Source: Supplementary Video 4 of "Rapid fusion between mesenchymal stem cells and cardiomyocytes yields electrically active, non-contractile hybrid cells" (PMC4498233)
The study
The authors plate human bone marrow mesenchymal stem cells (hMSCs) at low density onto neonatal rat ventricular myocytes (NRVMs), and study cell fusion between the two types and the calcium handling, electrical properties and contraction of the cells involved.

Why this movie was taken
It belongs to a comparison of live cells at different ages of co-culture; this one is from the late group (more than 1 day old, exact age not given). hMSCs carry the calcium indicator gCaMP3 (green, brighter when calcium rises) and NRVMs carry mCherry (red); the authors count cells with both labels as hybrid cells. The labelling is inferred from the text and colours. There is a single field. The first frame shows red and green together and the last shows green only, so the loss of red is probably a change of display. No drug treatment is mentioned. Frame interval and duration are not given; there is a scale bar without a stated length.

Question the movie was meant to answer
In late co-cultures, does the green signal in the labelled cells change over time, and do these cells change shape or move?

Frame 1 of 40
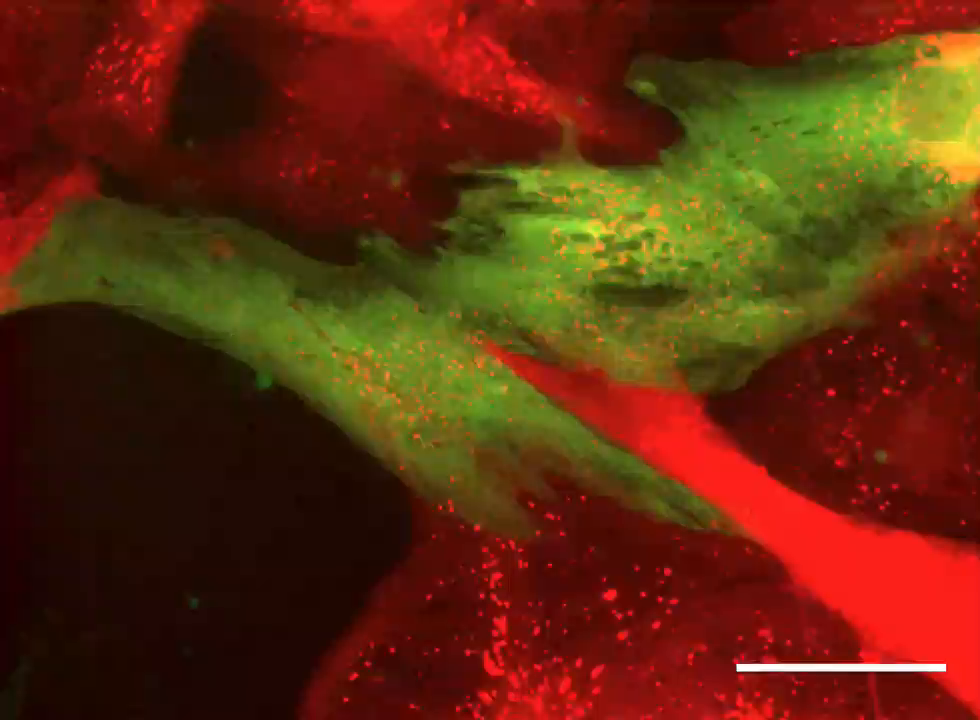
Two human stem cells lie stretched among neonatal rat ventricular myocytes, and the question is whether cells carrying both labels behave like muscle. A myocyte's action potential opens L-type calcium channels, which triggers calcium release from the sarcoplasmic reticulum. Calcium then binds troponin and the sarcomeres shorten until SERCA and the sodium-calcium exchanger clear it. Mesenchymal stem cells have calcium channels and pumps but no beating contractile apparatus; in other work their oscillations rely on store release and entry and are slow, about eight spikes in 30 minutes (PMC5397732). A hybrid could inherit myocyte parts through fusion, while gap junctions could pass on excitation without any mixing of cytoplasm. gCaMP3 reports only the calcium side, in cells derived from hMSCs.

Here both gCaMP3 cells are broad and flat, with frayed, tapering margins that suggest strong adhesion. Both contain many mCherry puncta, densest in their central regions, over a weaker diffuse signal that roughly matches the dim neighbouring myocytes there and clearly exceeds the cell-free gap. Similar puncta fill the myocytes; they are probably lysosomes, where mCherry stays fluorescent (PMC3931630). Fusion could have delivered both, but so could uptake of vesicles or debris for the puncta, and gCaMP3 light leaking between channels or a myocyte lying above or below for the diffuse part. Strong overlap of the two labels at one end of the upper cell has the same ambiguity. A heavily labelled, spindle-shaped mCherry cell wedges between them. gCaMP3 is moderately bright in both, but one frame cannot separate calcium level from indicator amount or cell thickness.

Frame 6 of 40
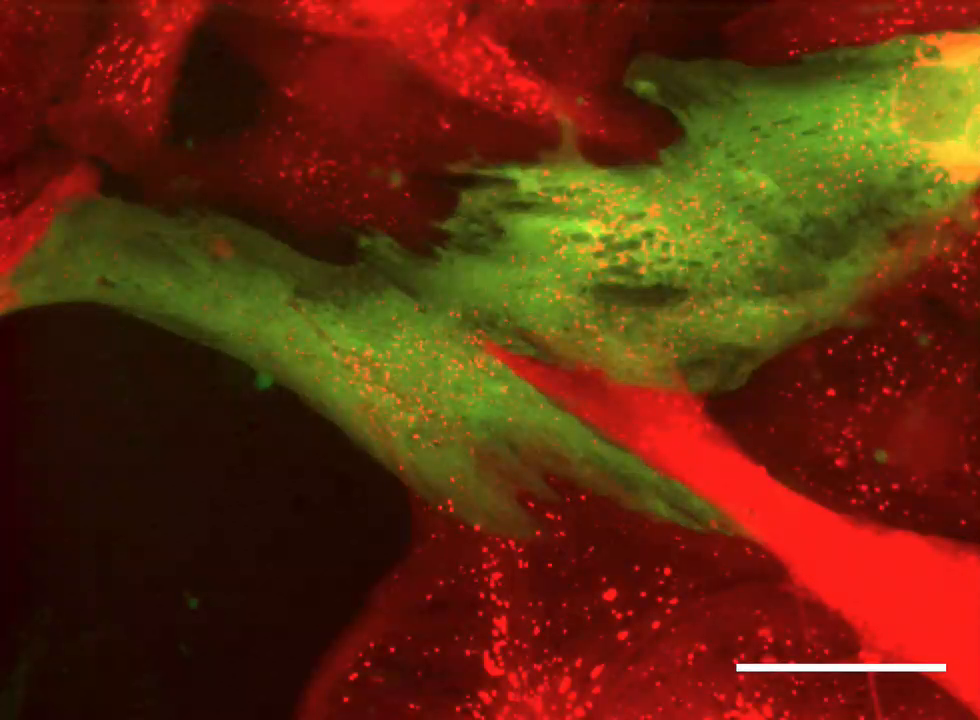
Neither gCaMP3 cell shows a calcium transient, a contraction or any movement over this interval. The indicator stays at the same level in both, their frayed margins keep their outlines, and the neighbouring myocytes do not visibly shorten or tug on them. The mCherry puncta also hold their positions, and their crisper look now is image compression, not new vesicles.

That stillness fits cells resting between beats, or hybrids with no working excitation-contraction coupling, but it cannot choose between them. Without a frame interval, these frames could span less than one diastolic pause. They may also be a single two-label picture held on screen to identify the cells, since even the puncta, which in living cells usually jostle within seconds, do not shift. The steady gCaMP3 is therefore not yet evidence that these cells are calcium-silent.

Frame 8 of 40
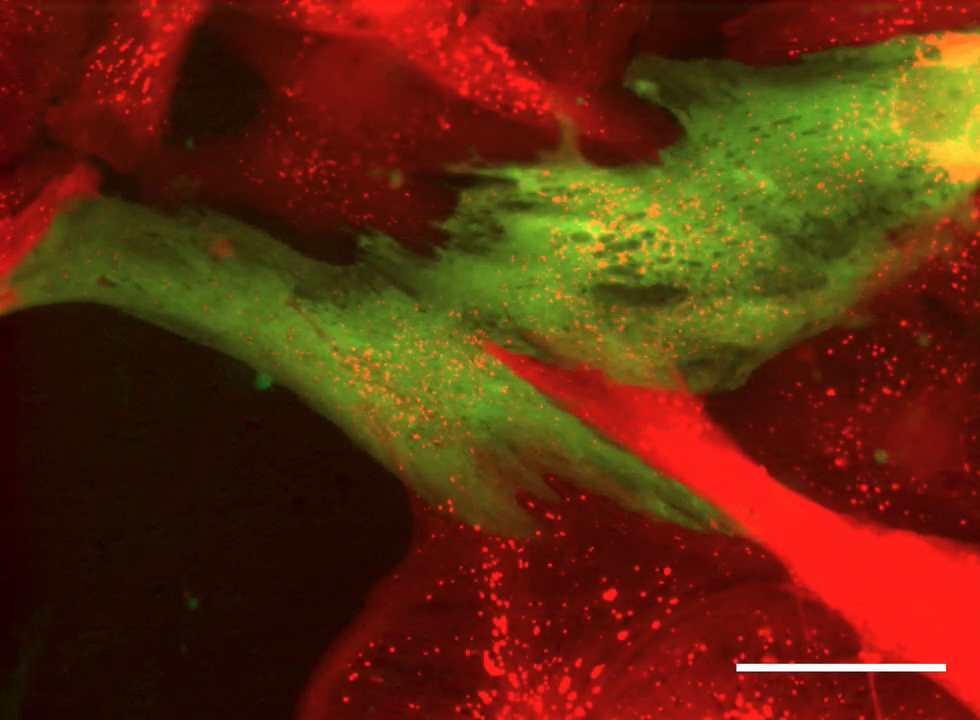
Nothing in the co-culture changes over this interval: gCaMP3 stays level in both cells, neither shortens, and their frayed margins remain fixed against the myocytes around them. The mCherry puncta again hold the same positions in the gCaMP3 cells and in their neighbours, and the only differences are in compression grain, most obvious over the cell-free gap.

This adds weight to the idea that a single two-label picture is being held to identify the cells. Vesicles riding on microtubules and motors would be expected to shift at least slightly in live cells, unless these frames are only milliseconds apart. The calcium question therefore stays open. The informative test will be whether gCaMP3 rises and falls once the recording is clearly running, and whether any rise comes with shortening of the same cell.

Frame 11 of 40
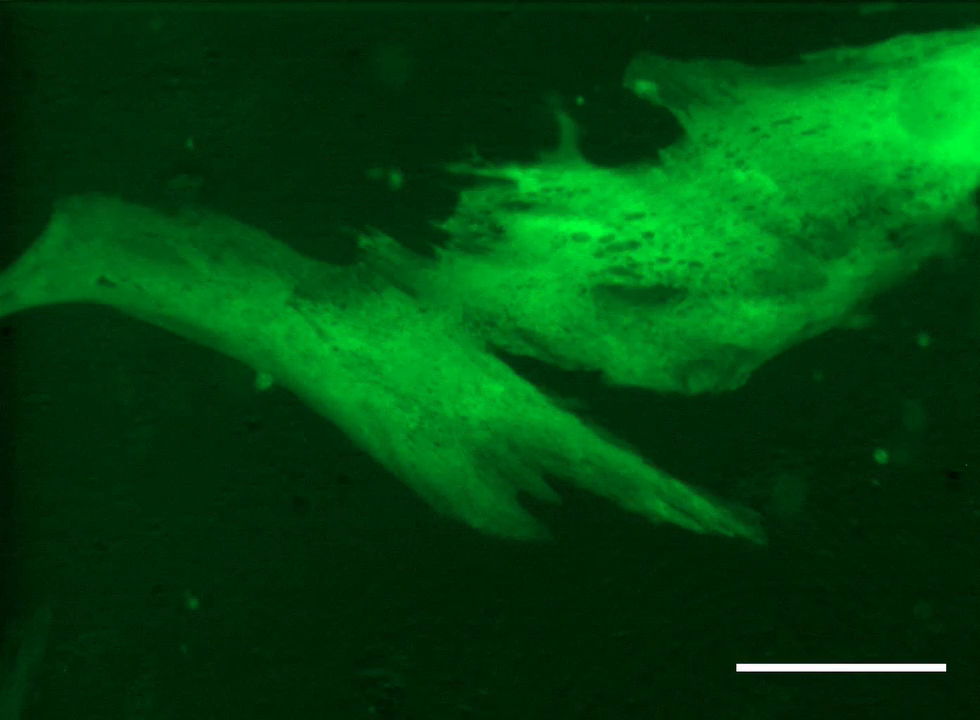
The two gCaMP3 cells show no calcium rise that can be trusted here. They look brighter only as the display drops mCherry, and the cell-free background brightens too, so the change is probably one of scaling. Their margins also stay in place, so neither cell has shortened.

With mCherry removed, gCaMP3 can be seen to stop at the edges of the two cells. The heavily labelled myocyte wedged between them has no clear gCaMP3 of its own, which argues against open cytoplasmic continuity with either cell. Gap junctions remain possible, since they pass ions but not a protein this large. The lower cell's tapered tip reaches a little further than it appeared to, because it overlaps that myocyte.

In the upper cell, gCaMP3 surrounds a dimmer, round area, probably the nucleus. The strong label overlap lies around it, where a thicker cell body could brighten both signals. Small dark gaps probably mark organelles that exclude the indicator, and no sarcomere-like striations are visible.

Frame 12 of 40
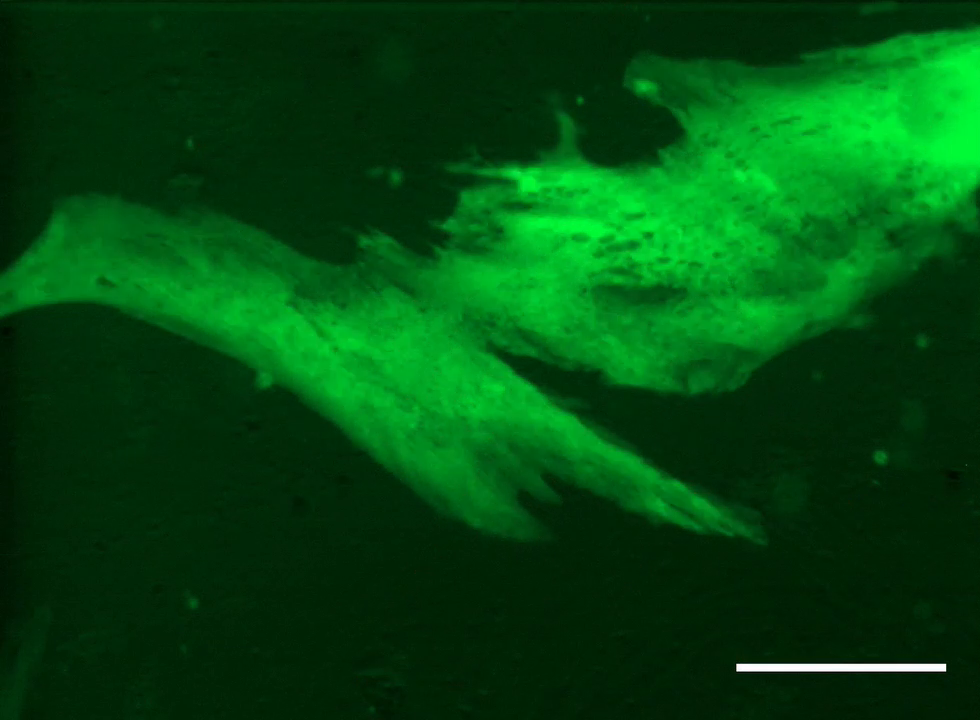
Both gCaMP3 cells may be starting a calcium rise together. The indicator climbs by about a tenth in the two cell bodies and by about a quarter in the lower cell's thin arm. The cell-free background does not brighten with them, so this looks less like the display scaling suspected earlier, although a leftover of the display change cannot be excluded from one step.

If real, the calcium could come from internal stores, from entry across the membrane, or through gap junctions with a beating myocyte. In the upper cell the region around the nucleus gains most in absolute terms, but it need not be the source: the cell is probably thicker there and holds more indicator, so a cell-wide rise would also look largest there.

Neither gCaMP3 cell has shortened, since the upper cell's organelle-like gaps and the margins of both keep their positions. Specks lying over the neighbouring myocytes do shift slightly outward in the same step, so those myocytes may be contracting. One step cannot show a beat. A subsequent fall of the indicator, with the specks returning, would distinguish a transient from a lasting brightness shift.

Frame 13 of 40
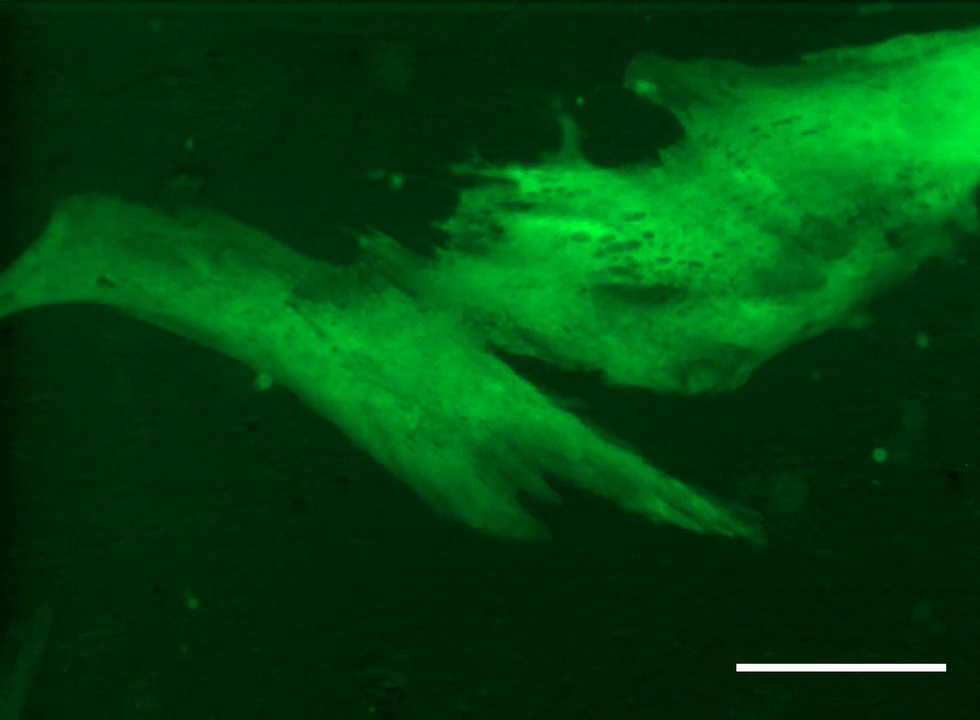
GCaMP3 now falls in both cells together, while the cell-free background stays level. The upper and lower cell bodies lose a similar share of their signal, and the lower cell's thin arm loses at least as much. This supports the rise suspected in the last note as the start of a brief calcium transient shared by both cells, although one rise and fall does not establish a rhythm. Calcium is probably being pumped back into stores by SERCA and out across the membrane, and gCaMP3 then releases its calcium. The frames cannot separate these routes, or tell whether excitation came from a coupled myocyte or from the cells themselves.

The cytoplasm around the upper cell's nucleus dims more clearly than the nuclear area, perhaps because nuclear calcium clears later, though overlying cytoplasm and near-saturated brightness make this uncertain.

Specks over the neighbouring myocytes spring back by about 2% of the scale bar's length at the most mobile one, as if those myocytes relax while calcium falls in the gCaMP3 cells. The upper cell's organelle-like gaps and broad margins hold still, which suggests weak or absent contractile coupling in it.

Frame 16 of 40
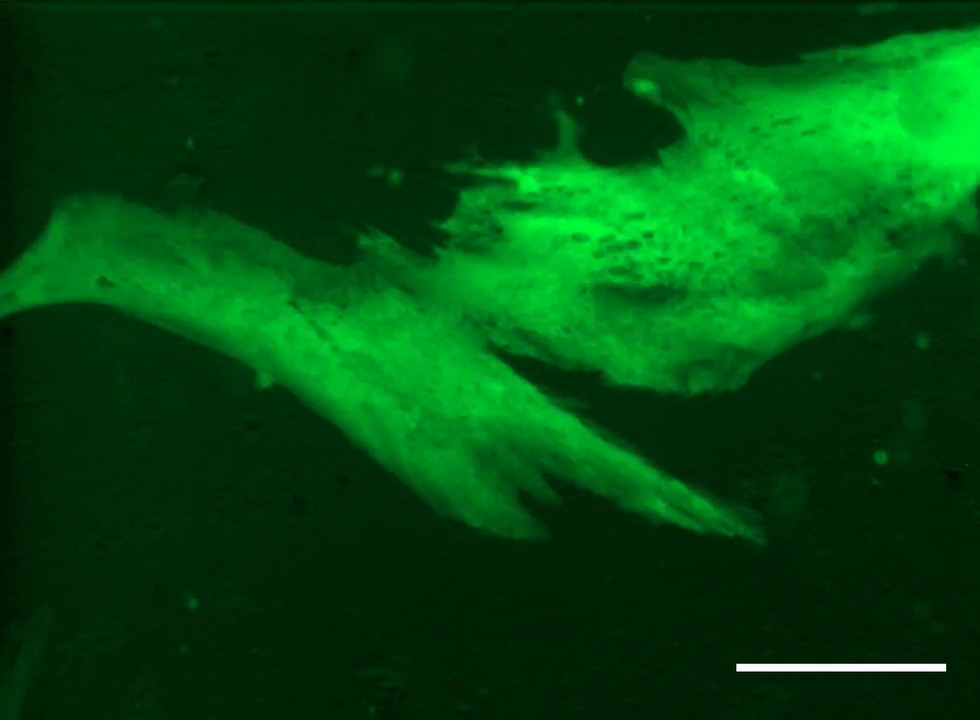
Both gCaMP3 cells finish one calcium decline and begin another rise. The indicator falls to a low at frame 14, then climbs over the next two frames across both cell bodies while the cell-free background stays level. Shared timing suggests a common drive. Specks over the neighbouring myocytes move outward again in the same two steps, partly at frame 15 and further at frame 16, so those myocytes appear to shorten as calcium rises in the gCaMP3 cells. Excitation passing through gap junctions from beating myocytes is therefore likely, though two events are few and direct coupling of the two cells remains possible.

The upper cell's nucleus adds evidence for real calcium cycling. It blends with the surrounding cytoplasm at the low, then stands out as a dimmer disc as the cytoplasm brightens more strongly. Uniform display scaling would not produce that shift. A smaller nuclear signal is enough to explain it; a later nuclear rise, known from paced myocytes (PMC4405540), is not resolved here.

Neither gCaMP3 cell clearly shortens: the organelle-like gaps and broad margins stay in place through this second rise, so contractile coupling still appears weak or absent.

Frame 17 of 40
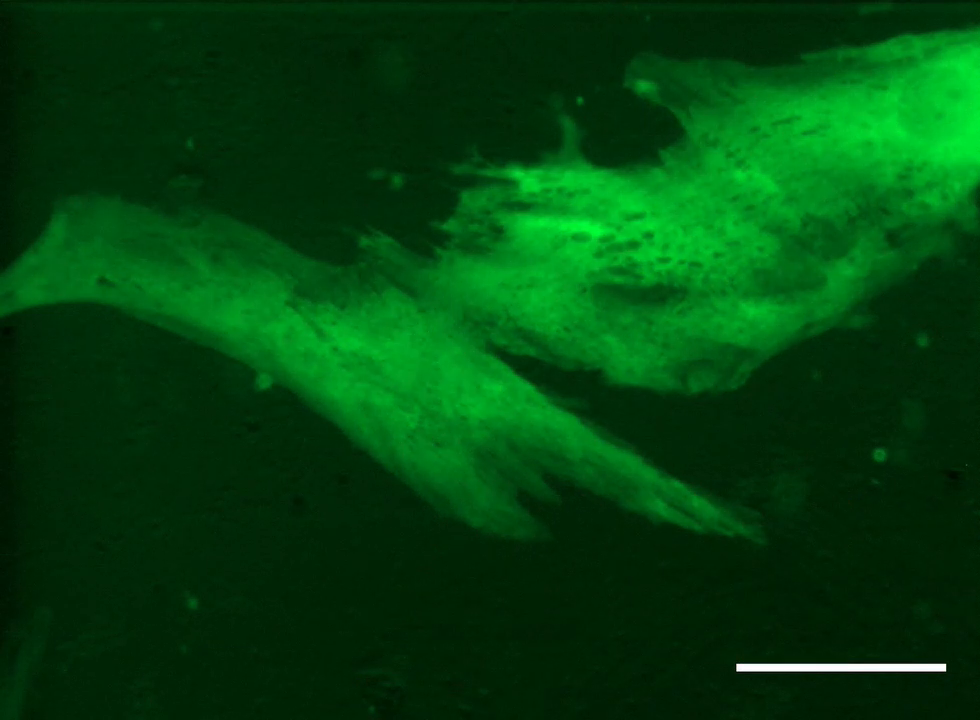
Both gCaMP3 cells now enter a second calcium decline, so the calcium signal has risen and fallen twice, with high points about four frames apart. The indicator dims across both cell bodies together while the cell-free background holds. In the same step, specks over the neighbouring myocytes spring back almost to their resting positions, so those myocytes relax as calcium falls. Repetition with a matching mechanical beat makes excitation from beating myocytes through gap junctions more likely than coincidence, but two cycles do not show which cell leads. The beat rate also remains unknown without the frame interval.

In the upper cell, the cytoplasm around the nucleus loses more signal than the nuclear area, so the disc stands out less. Most of that follows from its larger rise; it also loses a slightly greater share of the rise, which fits calcium clearing a little later from the nucleus.

The organelle-like gaps and broad margins stay in place. The absence of shortening again, while neighbouring cells visibly move, supports weak or absent contractile coupling in the gCaMP3 cells.

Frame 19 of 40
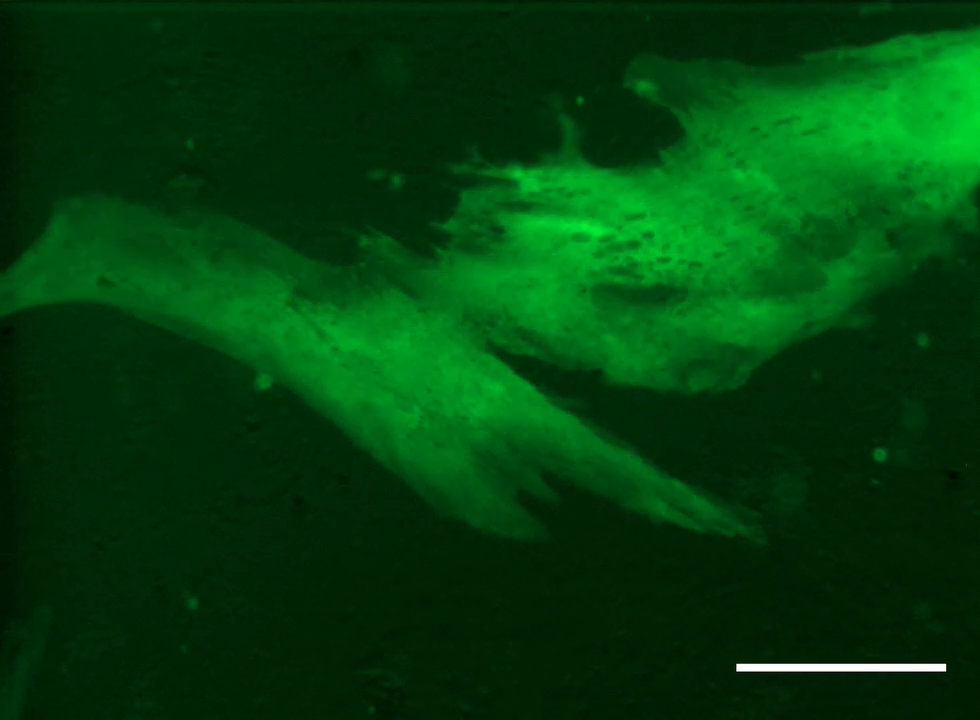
Both gCaMP3 cells keep clearing calcium, and neither has started a third rise. The indicator dims across both cell bodies, mostly in the first step and only a little in the second, while the cell-free background holds. A slowing fall is expected as calcium nears its resting level and pumps and exchangers have less to remove, though gCaMP3's own slow calcium release probably stretches the tail.

The first decline had reached its low and turned upward within about three frames of its high point; this one has not. The cycle may therefore be less regular than two high points suggested. A variable myocyte beat, an occasional failure of excitation to spread, or oscillations generated by the cells themselves could all do this, as could coarse sampling.

In the upper cell the nucleus again blends into the dimming cytoplasm, as at the previous low. The organelle-like gaps and frayed margins stay put, so neither shortening nor visible relaxation accompanies this decline.

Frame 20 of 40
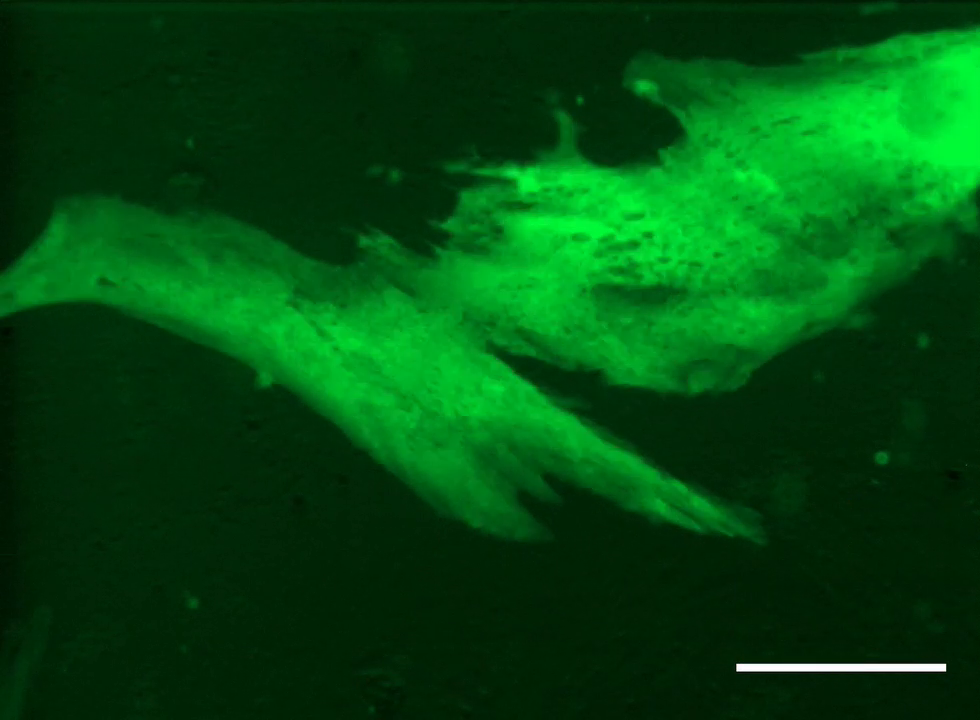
Both gCaMP3 cells start a third calcium rise together, and it is abrupt: the indicator climbs from its low to strong brightness in one frame, while the cell-free background stays dark. The doubt about regularity in my last note looks premature, because this rise keeps the roughly four-frame spacing if it is near its peak. A steep rise after a slower decline suggests triggered calcium entry or release followed by gradual removal, although gCaMP3's slow unbinding exaggerates the asymmetry.

The neighbouring myocytes twitch in the same frame. Specks lying over them on two sides of the upper cell jump outward, one by about 2.5% of the scale bar's length, and the upper cell's thin side process is drawn slightly outward too. A third calcium rise in step with neighbouring contraction favours pacing through gap junctions, though excitability acquired through fusion could also let the cells respond, and stretch might itself admit calcium.

The upper cell's nucleus reappears as a dimmer disc, because its signal rises less than that of the cytoplasm. The organelle-like gaps hold their spacing and the broad margins do not pull inward, so no clear shortening accompanies this strong rise, even though the frame does catch the neighbours' contraction.

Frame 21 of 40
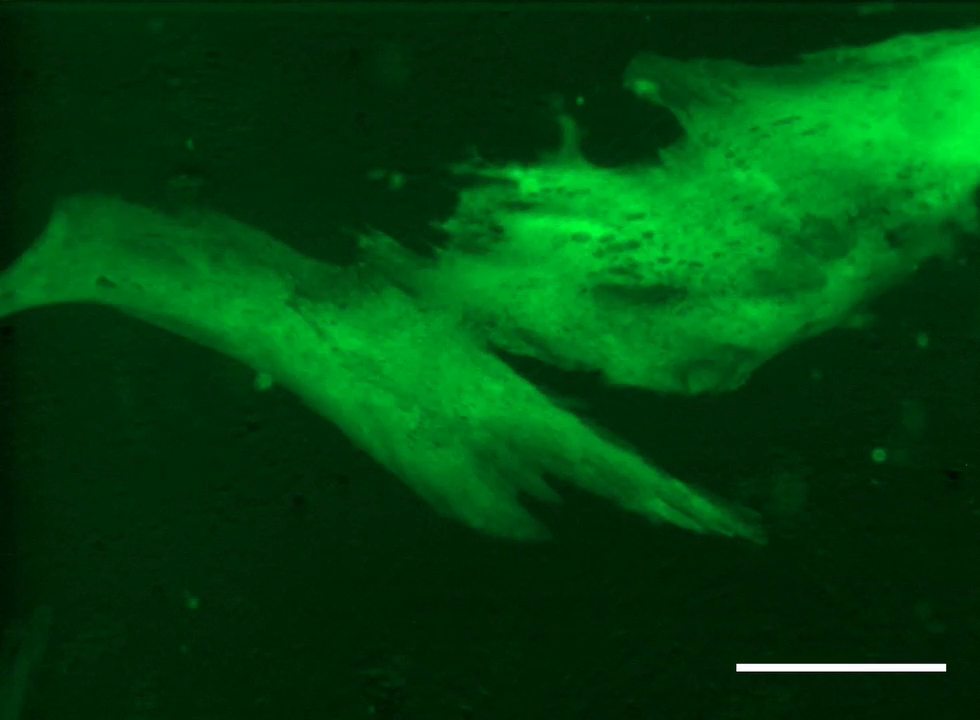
Both gCaMP3 cells begin a third calcium decline right after the rise, so frame 20 was the high point among these frames and the four-frame spacing of the peaks holds for another cycle. The indicator dims in step in the two cells: both bodies lose nearly two-thirds of their rise, while the lower cell's arm and tips lose only about half. Calcium, or the indicator's response to it, therefore lags in those thin parts. Around the upper cell's nucleus the cytoplasm also loses a somewhat larger share than the nuclear area, and the disc fades into it, as expected if calcium leaves the nucleus last.

The neighbouring myocytes relax in the same step. The specks over them return most of the way to rest, and the upper cell's thin side process springs back with them. This is recoil from the outward pull of the calcium peak, not a delayed contraction of the gCaMP3 cells, whose organelle-like gaps and broad margins hold. Calcium and neighbouring movement rising and falling together further favours pacing by beating myocytes, without excluding that the gCaMP3 cells are excitable themselves.

